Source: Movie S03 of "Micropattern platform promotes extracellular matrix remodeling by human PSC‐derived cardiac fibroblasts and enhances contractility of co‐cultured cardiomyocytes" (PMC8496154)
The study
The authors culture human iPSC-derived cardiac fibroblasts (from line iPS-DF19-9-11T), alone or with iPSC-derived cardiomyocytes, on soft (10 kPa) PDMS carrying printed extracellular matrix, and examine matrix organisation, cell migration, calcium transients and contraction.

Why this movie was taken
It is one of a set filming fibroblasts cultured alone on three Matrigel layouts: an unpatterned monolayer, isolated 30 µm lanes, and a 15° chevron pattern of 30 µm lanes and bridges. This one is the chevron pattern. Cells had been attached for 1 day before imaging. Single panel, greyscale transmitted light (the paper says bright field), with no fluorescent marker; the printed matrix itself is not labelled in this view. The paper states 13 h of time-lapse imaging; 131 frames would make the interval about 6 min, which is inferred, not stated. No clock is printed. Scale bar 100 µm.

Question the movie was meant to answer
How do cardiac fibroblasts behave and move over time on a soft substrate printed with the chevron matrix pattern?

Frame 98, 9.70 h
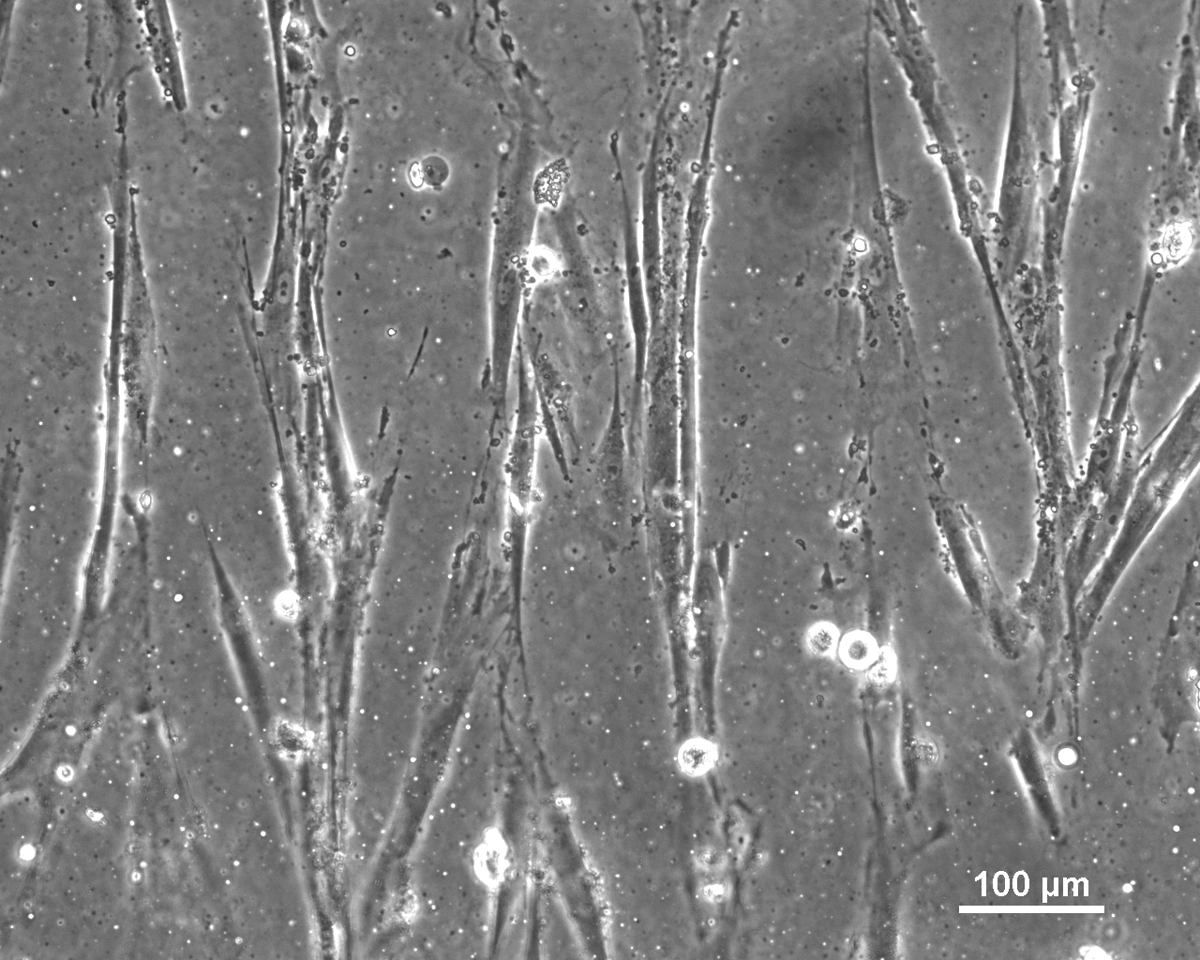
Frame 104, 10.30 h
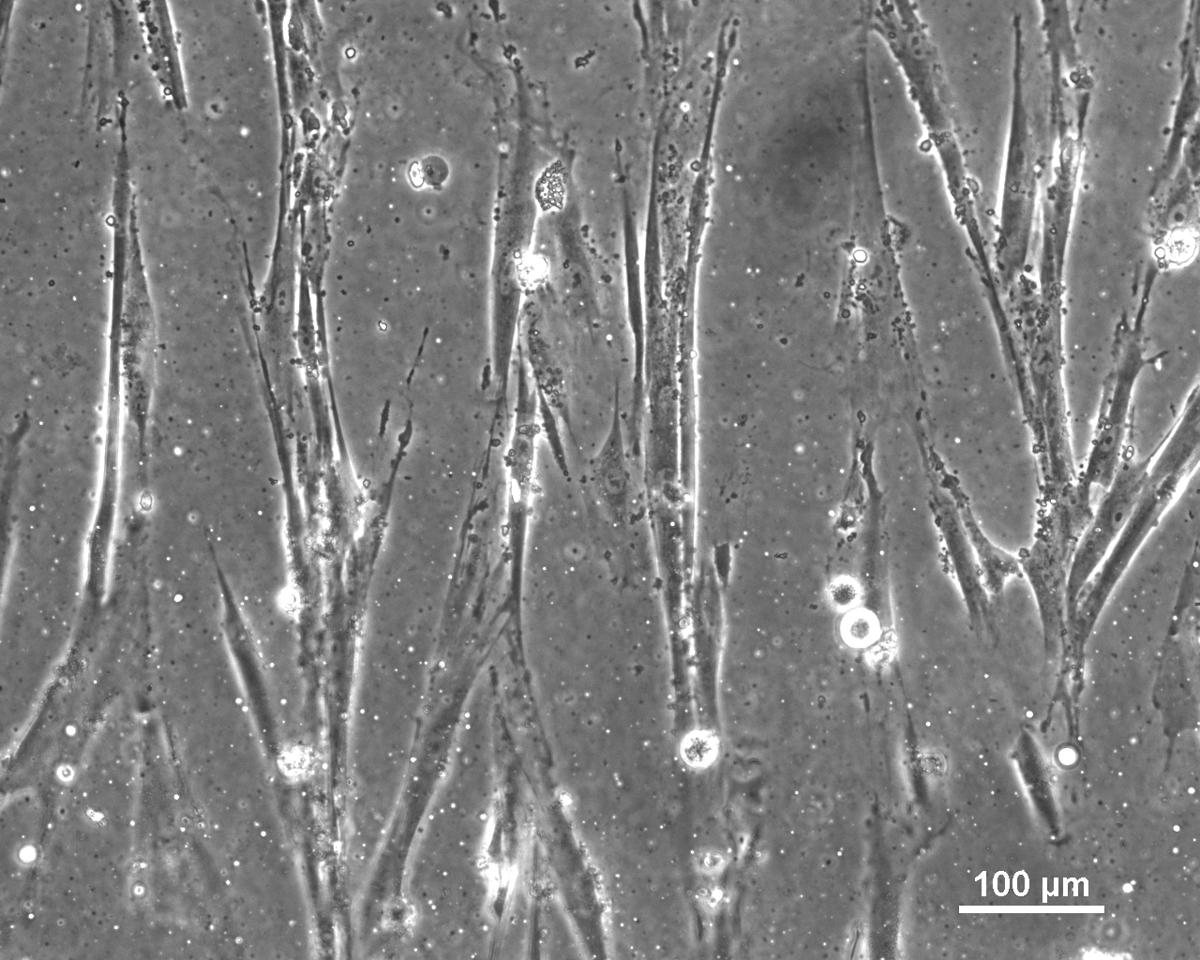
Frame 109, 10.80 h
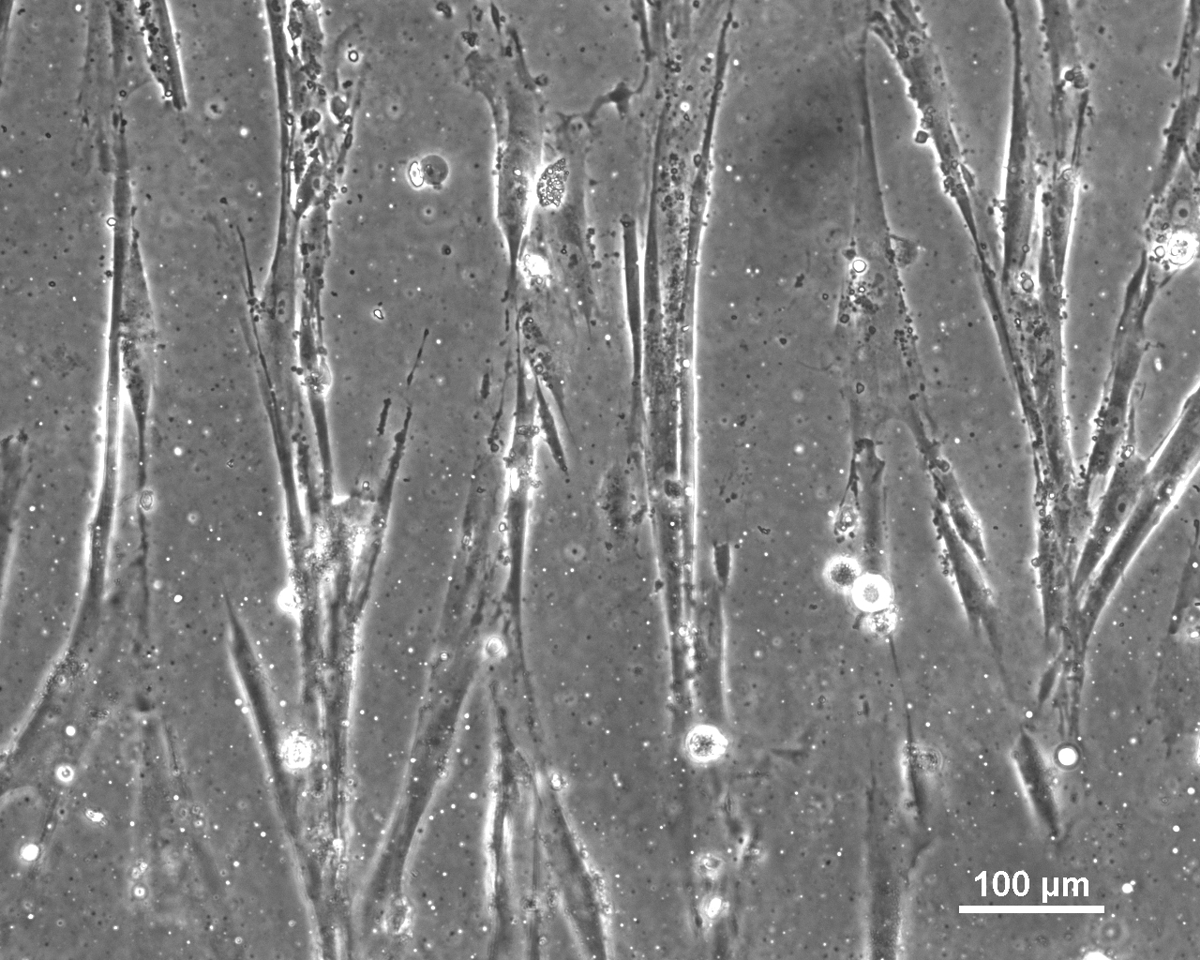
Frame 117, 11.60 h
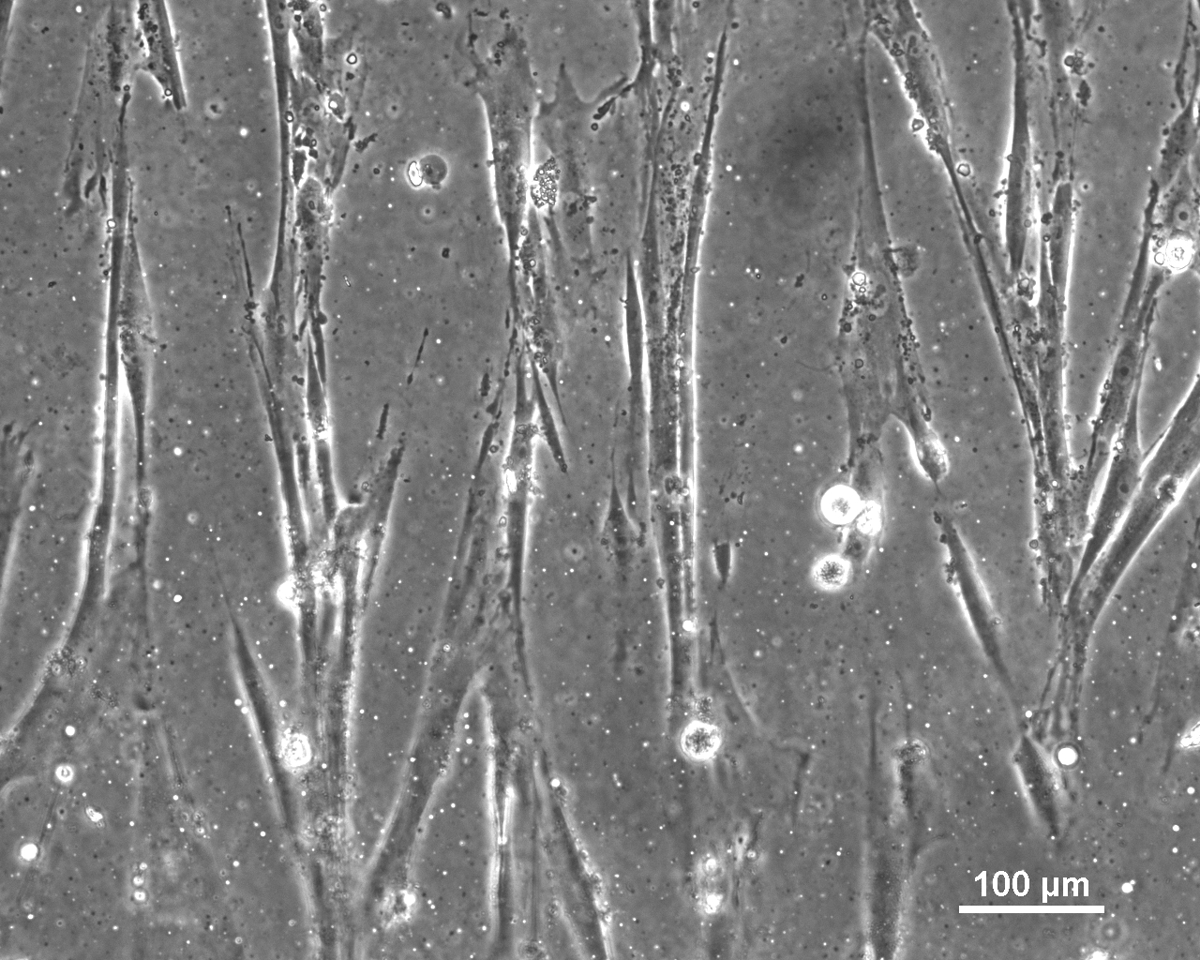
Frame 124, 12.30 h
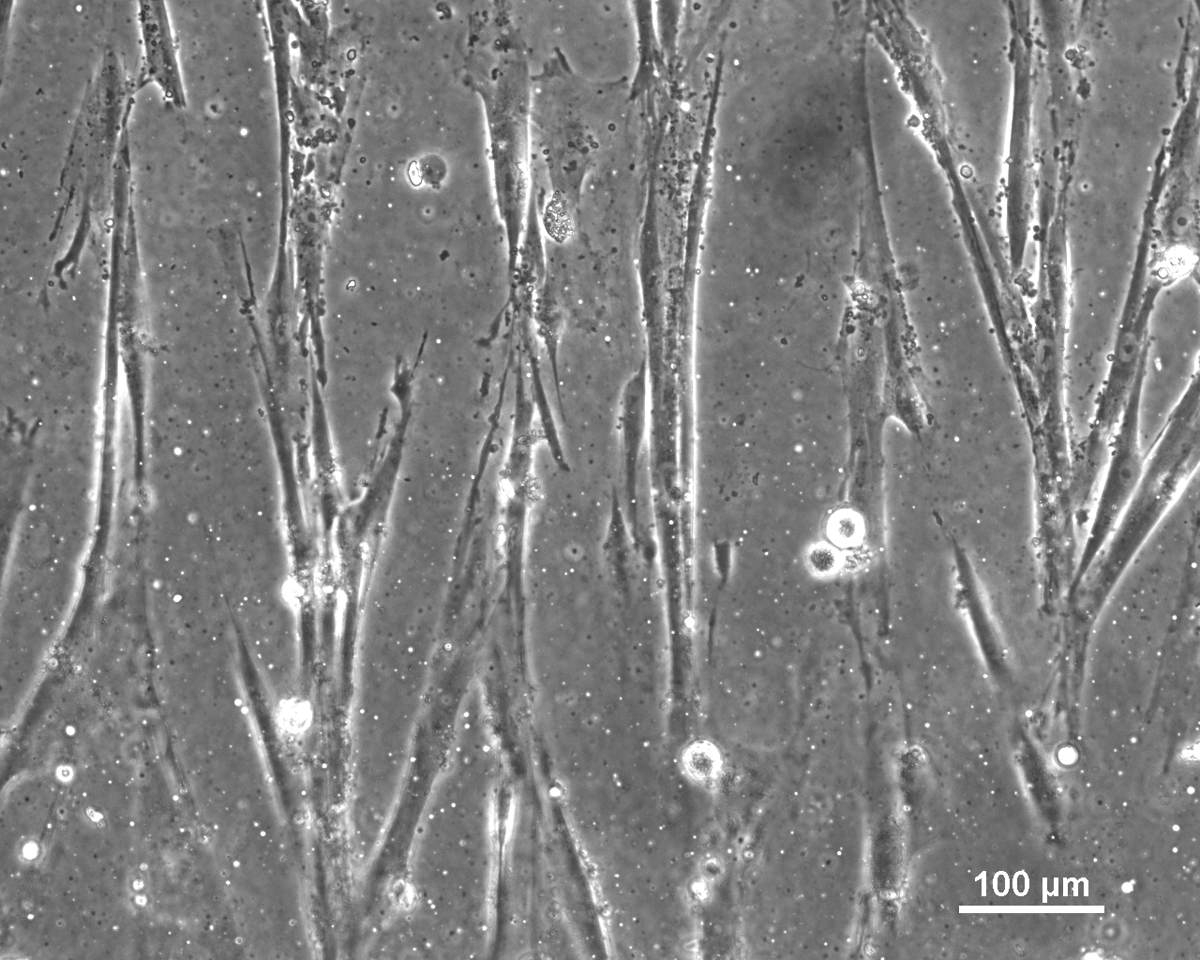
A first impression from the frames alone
A migrating fibroblast picks up bodies that had been stationary for hours. Seen: a phase-bright sphere holds one place from 0 h to about 9.6 h, then starts moving toward the apex within minutes of the migrating cell and its first sphere reaching it. A granular body farther along the same track is also fixed from 0 h and appears displaced or merged into the cluster at about 11.6 h. Established knowledge: fibroblasts and myofibroblasts can bind and engulf dying cells. Inference: the fibroblast may be collecting dead or unspread cells. No sphere shrinks or disappears, so this is transport, not demonstrated engulfment. Clearance by sweeping along a lane would be a function the movie was not designed to test.

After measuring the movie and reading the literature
Crawling heart fibroblast drags a loose body along
In one clear case, a crawling heart fibroblast that already carried a round body dragged away a second one that had sat still for over nine hours, which looks like sticky pick-up and is not shown to be eating of dead cells.

What cannot be settled comes first. No movie here carries a marker of cell death or engulfment, no inert cargo was added, and I did not obtain a pick-up rate over all contacts. The cause of what follows is therefore inferred.

One of the two claimed pick-ups is clear. A round body about 25 µm across rests beside a chevron lane for the first 96 frames, about 9.5 h at the inferred interval, moving no more than 3-4 px after drift correction. A fibroblast already hauling a sphere and a granular clump comes alongside. The resting body shifts 2-3 px at frame 97, moves plainly from 98 and ends about 67 µm away in the same cluster, while the background stays still.

Timing is less simple than the first reader said. The cell's edge lay about 10 µm away for about an hour first. The carried sphere was still 19 µm off at the first small shift and touched one frame later. A faint side protrusion reaches over at that time. The body moves towards the cell, so a pull fits better than a push, but which surface is sticky is untested.

The second claim is uncertain. The granular body disappears when the carried sphere covers its place, and earlier touches had not moved it.

Repeats are few. In S01 one debris cluster leaves with a passing fibroblast while a neighbouring speck stays. Two S01 spheres are touched but not carried, although one ends 8 µm from its start, and an S02 cluster is dropped and later passed by. Of seven contacted bodies examined, not a systematic sample, two are clearly carried, two are uncertain and three are not.

The simplest reading is that loosely held bodies stick and are dragged, with jumps that look like rear retraction. Specific binding of a dead cell remains possible: the body's centre darkens after contact, though it does not clearly shrink. Loose bodies elsewhere in this movie also move through open space. Clearance as a function is not shown.

Figure 3 and the text passages I read report migration, not carried bodies; the supplementary images were not opened. The nearest opened paper shows amoebae picking up, missing and losing particles, and dead-cell engulfment by cardiac myofibroblasts is reviewed elsewhere. What is left as new is one case in human iPSC cardiac fibroblasts. My eight literature searches found no match, which is weak evidence of absence.

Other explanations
1. Specific dead-cell binding, possibly a first step of engulfment, about 15%. For: cardiac myofibroblasts are reported to engulf dead cells; B's centre darkens after contact. Against: no clear shrinkage or cup in 3.4 h; other touched bodies are left. Not excluded.
2. B sticks only to carried sphere A (a version of the lead account, not separated from it). For: large motion begins at 98, when A touches B. Against: 2-3 px shift at 97 before A arrives; at 117-119 A and B are apart and later rejoin.
3. B detaches by itself, or flow moves it, about 5%. For: loose bodies elsewhere in S03 move through open space, for example a dark sphere that leaves a cell and travels at frames 19-25. Against: B was still for over 9 h and moved only at contact.
4. B is a live cell that starts to crawl, about 5%. Against: it stays round with no protrusions and moves with the cluster.
Clearance as a function is not demonstrated: no destination, digestion or benefit was measured.

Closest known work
NEAREST OPENED: PMC6364505 (passages read). Dictyostelium cells bump into microparticles, which may stick and be dragged or may stay behind (44 contacts scored), and cargo can be lost. Same: chance contact, drag, failure and loss. What is left as new here: the carrier is a human iPSC cardiac fibroblast on soft printed matrix and the cargo a cell-sized body already at rest, in one clear case.
PMC8306806 (review, passages read): myofibroblasts, but not fibroblasts, efficiently engulf apoptotic cells, using MFG-E8. Same: related cell type. Differs: engulfment, not haulage; cargo here unidentified.
PMC5299216 (abstract only): a bead placed by optical trap is carried rearward on a 3T3 fibroblast.
PMC5712531 (abstract only): fibroblasts long known as non-professional phagocytes.
From memory only, not tested: phagokinetic gold tracks.

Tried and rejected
Template tracking of sphere A was off target before about frame 92 and in parts of 97-111, so circle fits were used; some frames have no good fit.
The first detector of still-then-moving bodies missed B, so its output is not used as a null. The second recovered B (frame 95) and G (frame 108) but most displayed candidates are cell features or specks, and the S02 list was not inspected. No rate is quoted.
'The two touched S01 spheres stay put' was too strong in my first version. The sphere at (388,26) excursed about 6 px and ended within 1 px in x, with its y change matching drift. The sphere at (715,207) wobbled and ended about 11 px (8 µm) from its start in x, which drift does not explain, though it was not carried off. The statement that G was fixed to 2 px was also too tight; about 6 px is correct.
Pick-up at every contact was rejected. Checks returned no usable result.

